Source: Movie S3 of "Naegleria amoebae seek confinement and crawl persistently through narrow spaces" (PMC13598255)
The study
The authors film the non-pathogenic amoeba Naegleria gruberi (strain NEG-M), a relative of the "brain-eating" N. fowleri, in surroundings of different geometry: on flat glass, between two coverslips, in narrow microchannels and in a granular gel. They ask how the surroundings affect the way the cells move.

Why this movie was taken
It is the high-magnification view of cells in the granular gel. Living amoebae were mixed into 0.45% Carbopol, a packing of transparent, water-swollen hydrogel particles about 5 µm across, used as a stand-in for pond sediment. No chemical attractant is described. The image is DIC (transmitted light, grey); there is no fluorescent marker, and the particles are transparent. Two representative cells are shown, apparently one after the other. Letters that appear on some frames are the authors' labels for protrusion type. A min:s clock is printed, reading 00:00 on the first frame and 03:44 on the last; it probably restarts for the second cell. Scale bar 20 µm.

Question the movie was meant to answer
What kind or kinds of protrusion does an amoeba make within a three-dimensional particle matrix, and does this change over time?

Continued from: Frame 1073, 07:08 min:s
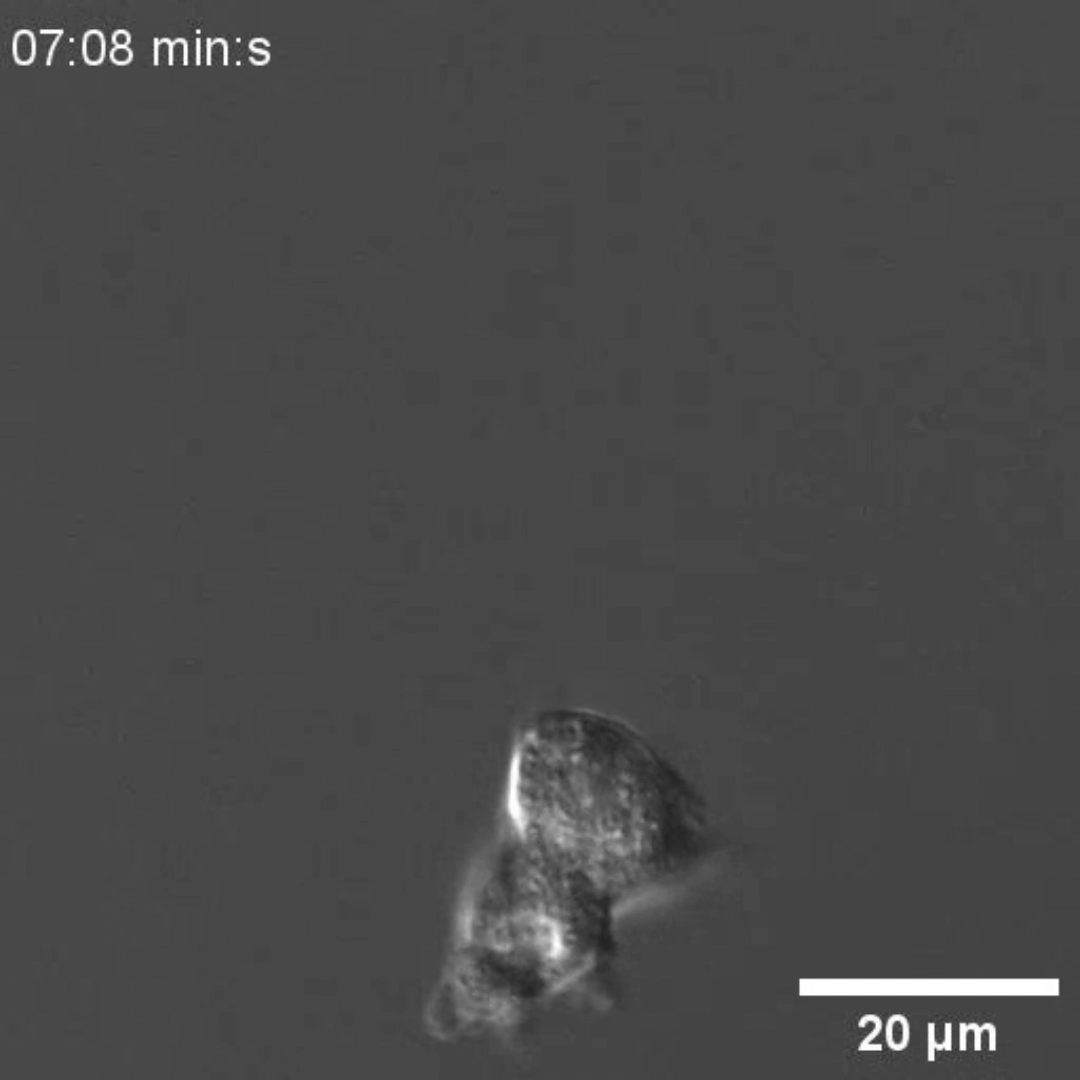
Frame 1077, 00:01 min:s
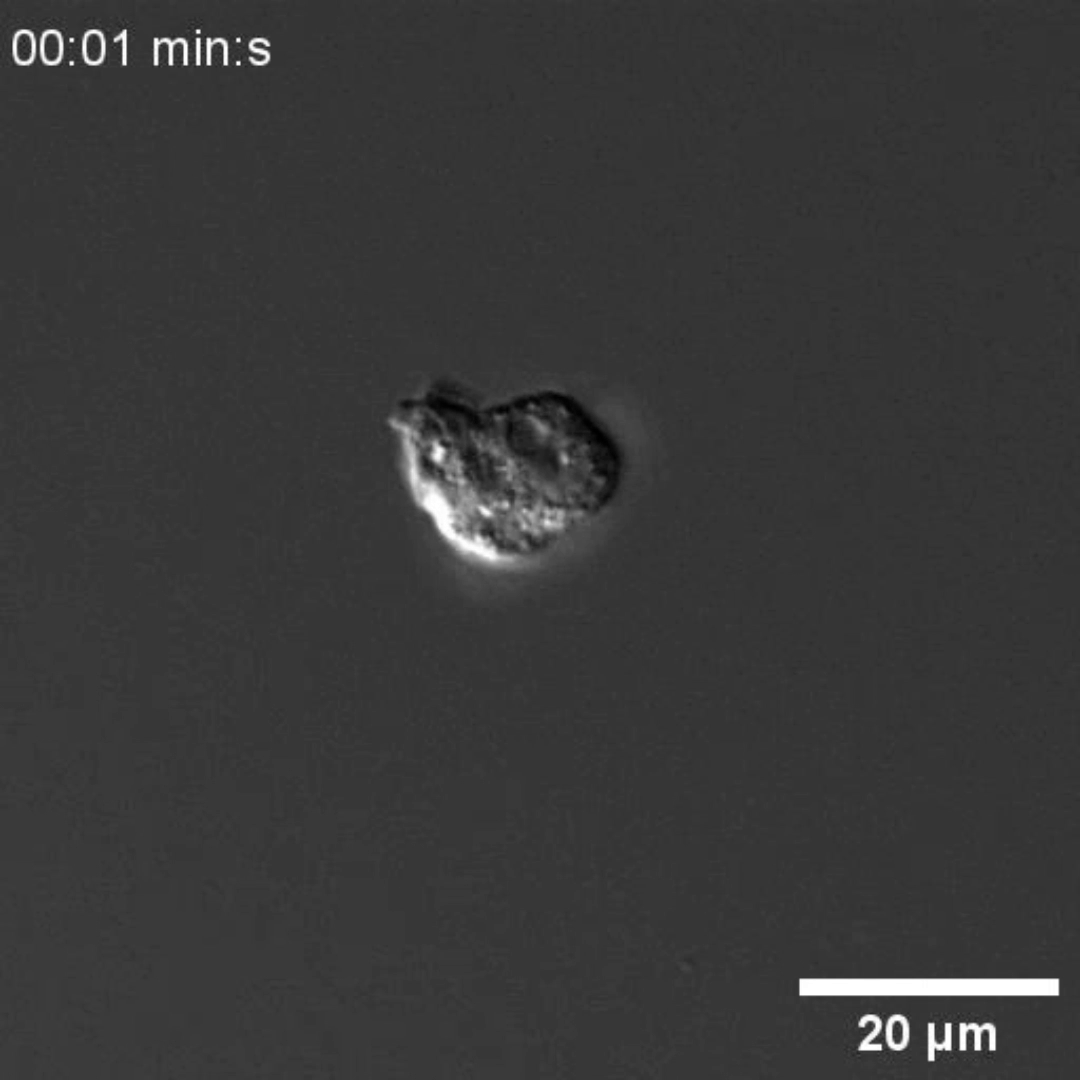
A second Naegleria amoeba begins here: the clock restarts, so the change in shape is a difference between individuals and not the first cell rounding up. Direction and protrusion type must be judged afresh. This cell is compact, about 18 by 13 µm, where the first began as a stretched, multi-lobed form. It may be sitting in a roomier pocket among the particles, between protrusions, or extending in depth, as the faint haze around it hints.

The cell is asymmetric, but its direction cannot yet be read. It carries a small ragged tuft at one end and a broad, rounded lobe across a notch. The tuft could be a uroid or the thin, irregular margin of a young actin-driven front; the lobe could be a front or simply the bulk of the body. Granules fill the lobe and a round inclusion, nucleus or vacuole, lies within it, so it is not a fresh, clear bleb, though an older bleb can refill with cytoplasm. In about one second the outline barely changes while granules shift inside, suggesting moving cytoplasm without net advance yet.

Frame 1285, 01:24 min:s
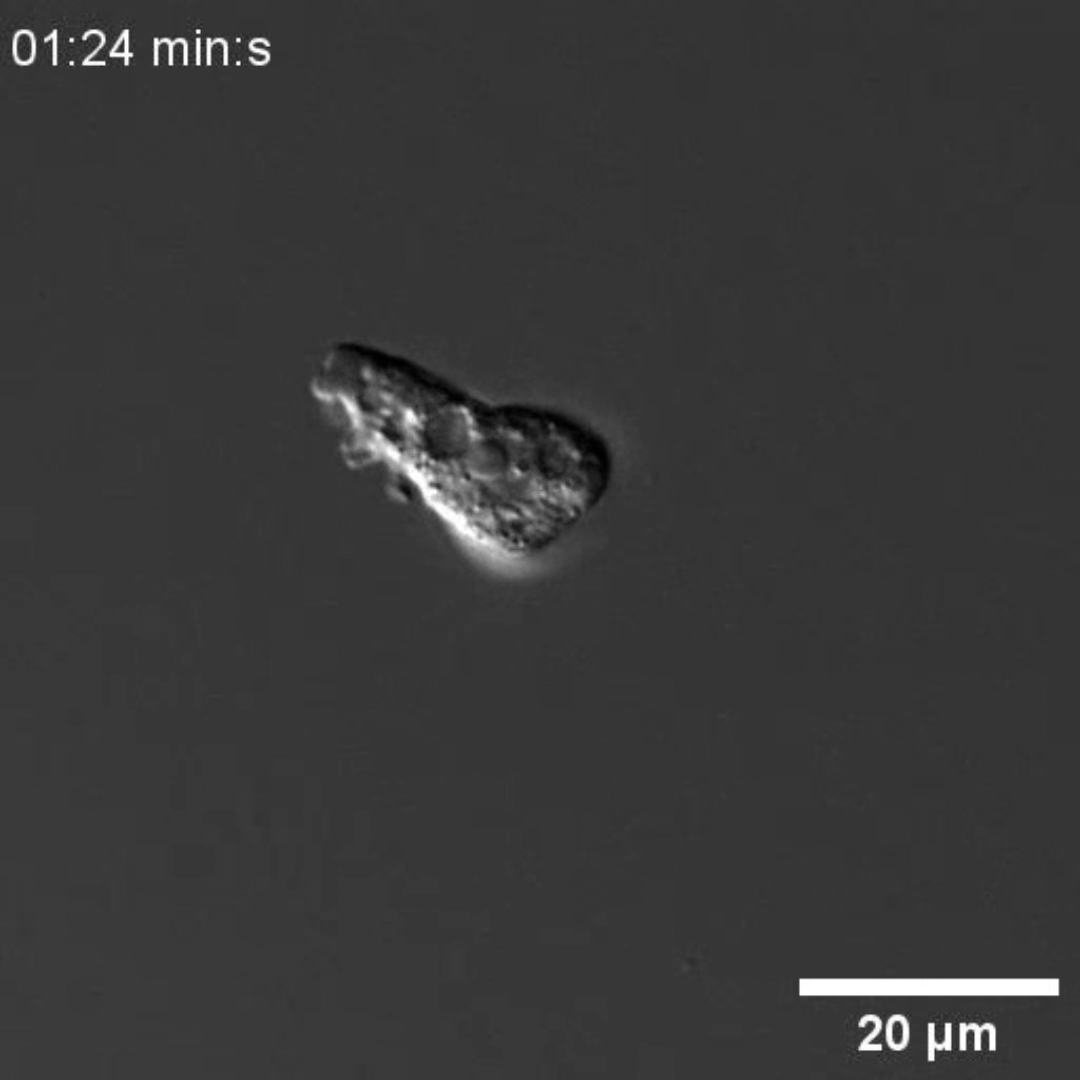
The amoeba inflates a bleb on one flank and opens a new front at its ragged tuft. Around 00:05 a smooth, clear knob pops out of the broad end, on the flank opposite the notch, and reaches about 2–3 µm by 00:10; the authors mark it B, presumably "bleb". It then stops growing, granules enter its widening base, and it is levelled into the outline by about 00:45. A bleb can therefore last some 40 s here once it has refilled, and the cell does not follow this one.

The tuft leads instead. That end pushes out about 7 µm in 83 s, mostly by 01:10, and fills with granular cytoplasm. The broad end retreats by less than 1 µm, so the cell stretches to about 25 µm with little net travel. The notch stays in place while the front extends past it, suggesting an unseen particle.

The front's tip is a rounded knob at 00:29, possibly another small bleb, formed as membrane bulges between two points. From 00:42 it carries thin, irregular flaps and loops, and by 01:24 several line one flank. Such ragged, granule-free edges favour branched-actin lamellae, with cytoplasm filling in behind.

Round inclusions become distinct mid-body; the one near the neck is probably a filling vacuole, though focus may contribute.

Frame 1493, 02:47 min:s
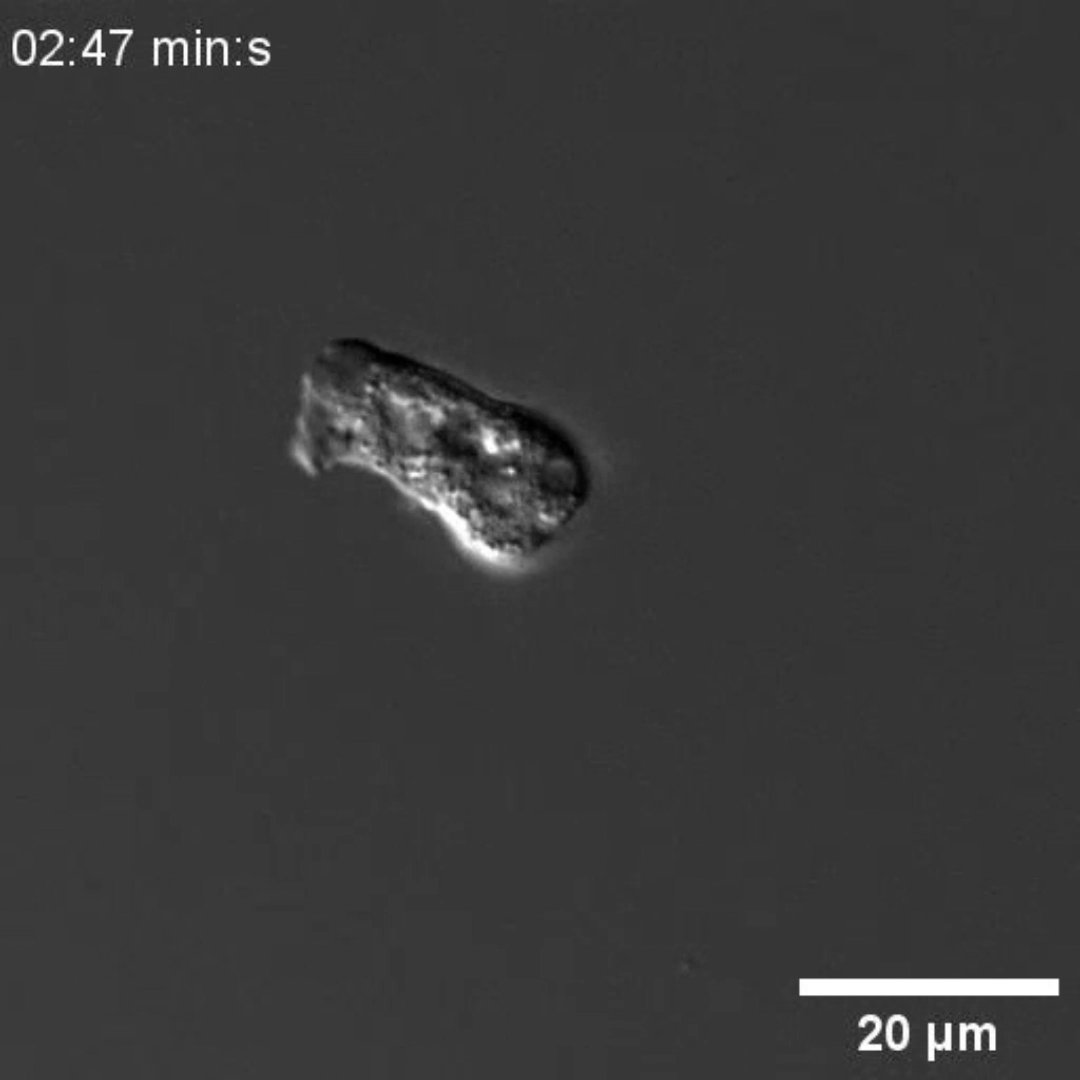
The amoeba consolidates its new front into one broad lamella, much as the first cell narrowed its options. The separate flaps along the flank shrink or merge between 01:24 and 01:52, when the authors mark L, presumably "lamellar". By 02:06–02:34 the front is a mostly granule-free sheet with shifting points and folds, and by 02:47 its edge is about 10 µm across and drawn into a corner. Persistence for about a minute, with continual reshaping and no sudden ballooning, favours branched actin over blebs.

Net advance is slow: front and rear each move only about 2 µm in 83 s. Meanwhile the neck thickens as the rear lobe slims, so cytoplasm is probably flowing forward under rear contraction. The notch flattens, so it may have been a waist in the cell or a particle that gave way, rather than a fixed obstacle. The large neck vacuole loses its distinct outline after 01:52, but discharge cannot be separated from movement out of focus.

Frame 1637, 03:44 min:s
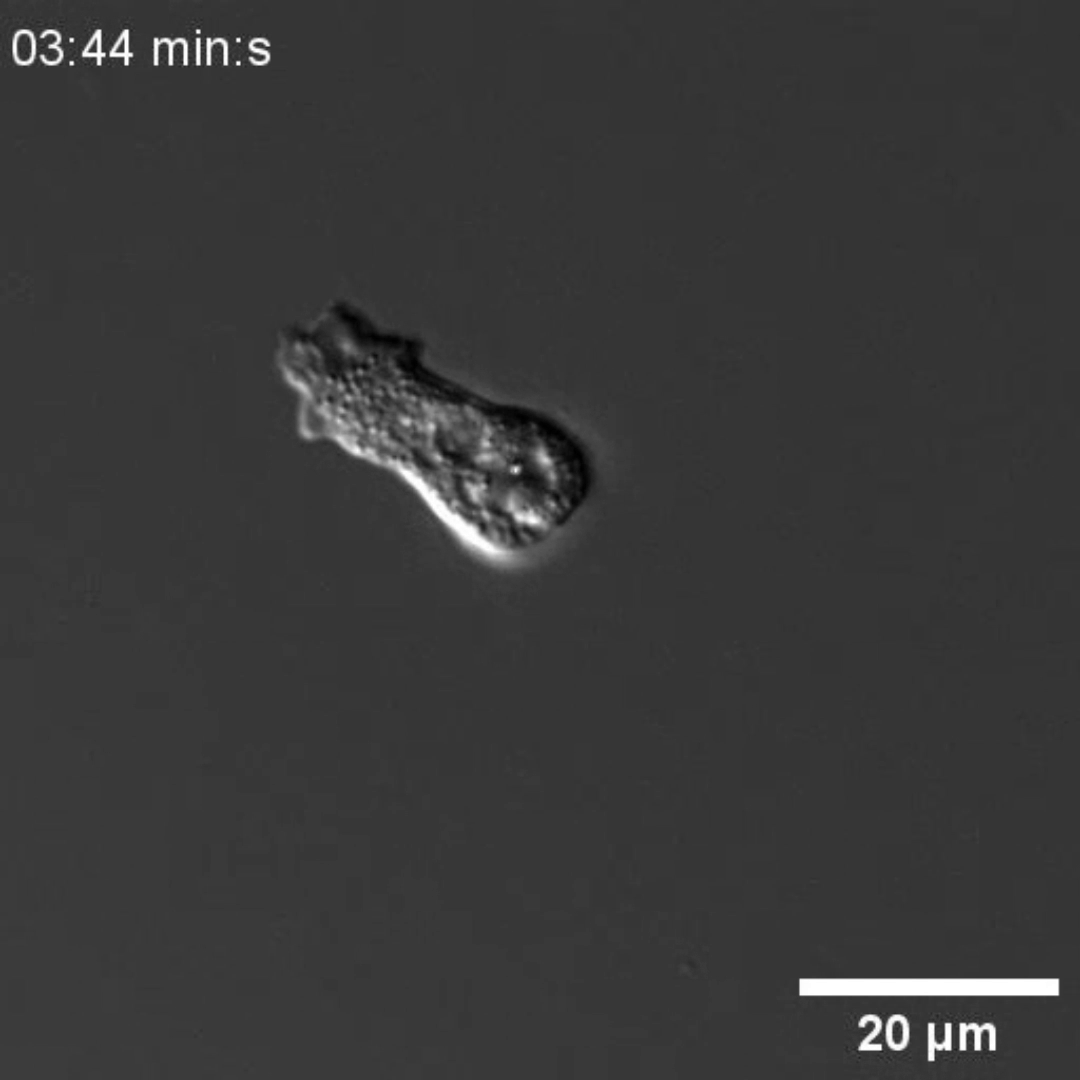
The amoeba runs a lamella and a bleb side by side at one front. The corner away from the notched flank stretches about 3 µm into a thin, sheet-like horn by 03:16, marked L by the authors. The opposite corner is being drawn in when, between 03:18 and 03:19, the membrane beside it rounds out into a clear, smooth lobe about 3 µm across, marked B, presumably "bleb". Growth in about a second fits pressure lifting membrane off the cortex, whereas the horn's growth over tens of seconds and its irregular edge fit branched actin.

The bleb then shrinks slowly and does not become the main front. Granules advance toward the horn by 03:25 and its edge breaks into several small flaps, so the cell turns toward that side.

A small hooked projection on the rear flank appears by 02:56, persists for about 40 s and is gone by 03:44. Its type is unclear, and the cell never routes its body into it. The rear hardly moves, so the cell reshapes without real travel as its neck narrows, perhaps between particles. A round inclusion sharpens there at 03:25–03:35, either vacuole or nucleus.

Both cells, then, make lamellar protrusions and blebs within minutes, and this front makes both at once.

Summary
Naegleria moves by extending protrusions of two kinds, filling one with cytoplasm and drawing up its rear, probably by actomyosin contraction. No marker shows actin or myosin here. The first amoeba, elongated among unseen particles, moved its rear a net distance of about 34 µm in 7 min. Its tail strand stuck, stretched and was retrieved repeatedly (clearest 00:00–01:37 and 03:54–05:54), and it blebbed at 03:04. From about 02:24 cytoplasm probably entered blurred front lobes, although changing depth exaggerated this. By 06:06 the front was branched, with one projection widened into a labelled lamella. The cell then absorbed that lamella, routed its body into a competing lobe, and from 06:51 advanced that lobe's tip with a labelled bleb that granules soon filled.

The second amoeba (clock restarted) began compact. A bleb popped out on its flank at about 00:05 and was absorbed by about 00:45, while its ragged end extended about 7 µm by 01:24. It merged several flaps into a broad sheet by 02:47, then turned toward one corner with a lamellar horn while a bleb formed at the opposite corner at 03:19. Its rear moved only a few micrometres, so it mainly reshaped itself.

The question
Within the particle matrix both cells make both kinds of protrusion. The authors mark L, presumably "lamellar", at 05:54–06:06 in the first cell and at 01:49–01:56 and 03:06–03:20 in the second: thin, angular or folded sheets that develop over tens of seconds. They mark B, presumably "bleb", at 03:02–03:04 (tail) and 06:52–06:57 (front) in the first cell, and at 00:05–00:08 and 03:19–03:20 in the second: smooth, clear, rounded lobes that swell within about 1–7 s. The mix changes over time without a one-way switch: a lamella precedes a bleb at the first cell's front, the second cell goes from bleb to lamella, and at 03:19 both share one front. The movie answers the question in kind but not in frequency: many lobes are out of focus and there are only two cells. Actin content is not visible here; in the study's unconfined, stained cells, lamellar protrusions contain actin polymer and blebs lack it.

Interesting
1. Blebs have different fates: the first cell's front bleb is filled and extended by another rounded rim, whereas the second cell's flank bleb is absorbed. Perhaps only blebs that open into a gap between particles are followed. Confidence is high for the fates, low for the cause. Fast 3D imaging of F-actin with labelled particles, with and without Arp2/3 inhibition, would test it.

2. A rear vacuole collapses within about a second near 04:36 and again near 05:24, about 48 s apart, then refills by about 06:02. It is probably a contractile vacuole, perhaps emptied with help from rear contraction. Confidence is high for the cycle, low for the coupling. Vacuole imaging in 3D under changed osmolarity and myosin inhibition would test it.

3. The first cell's tail tip holds while the rear advances, then is drawn in, and the tail blebs at 03:04. The tail may anchor the cell or simply snag, and the bleb may betray contractile pressure at the rear. Confidence is high for stick and release, low for function. Tracking fluorescent gel particles, or cutting the strand with a laser, would distinguish these.

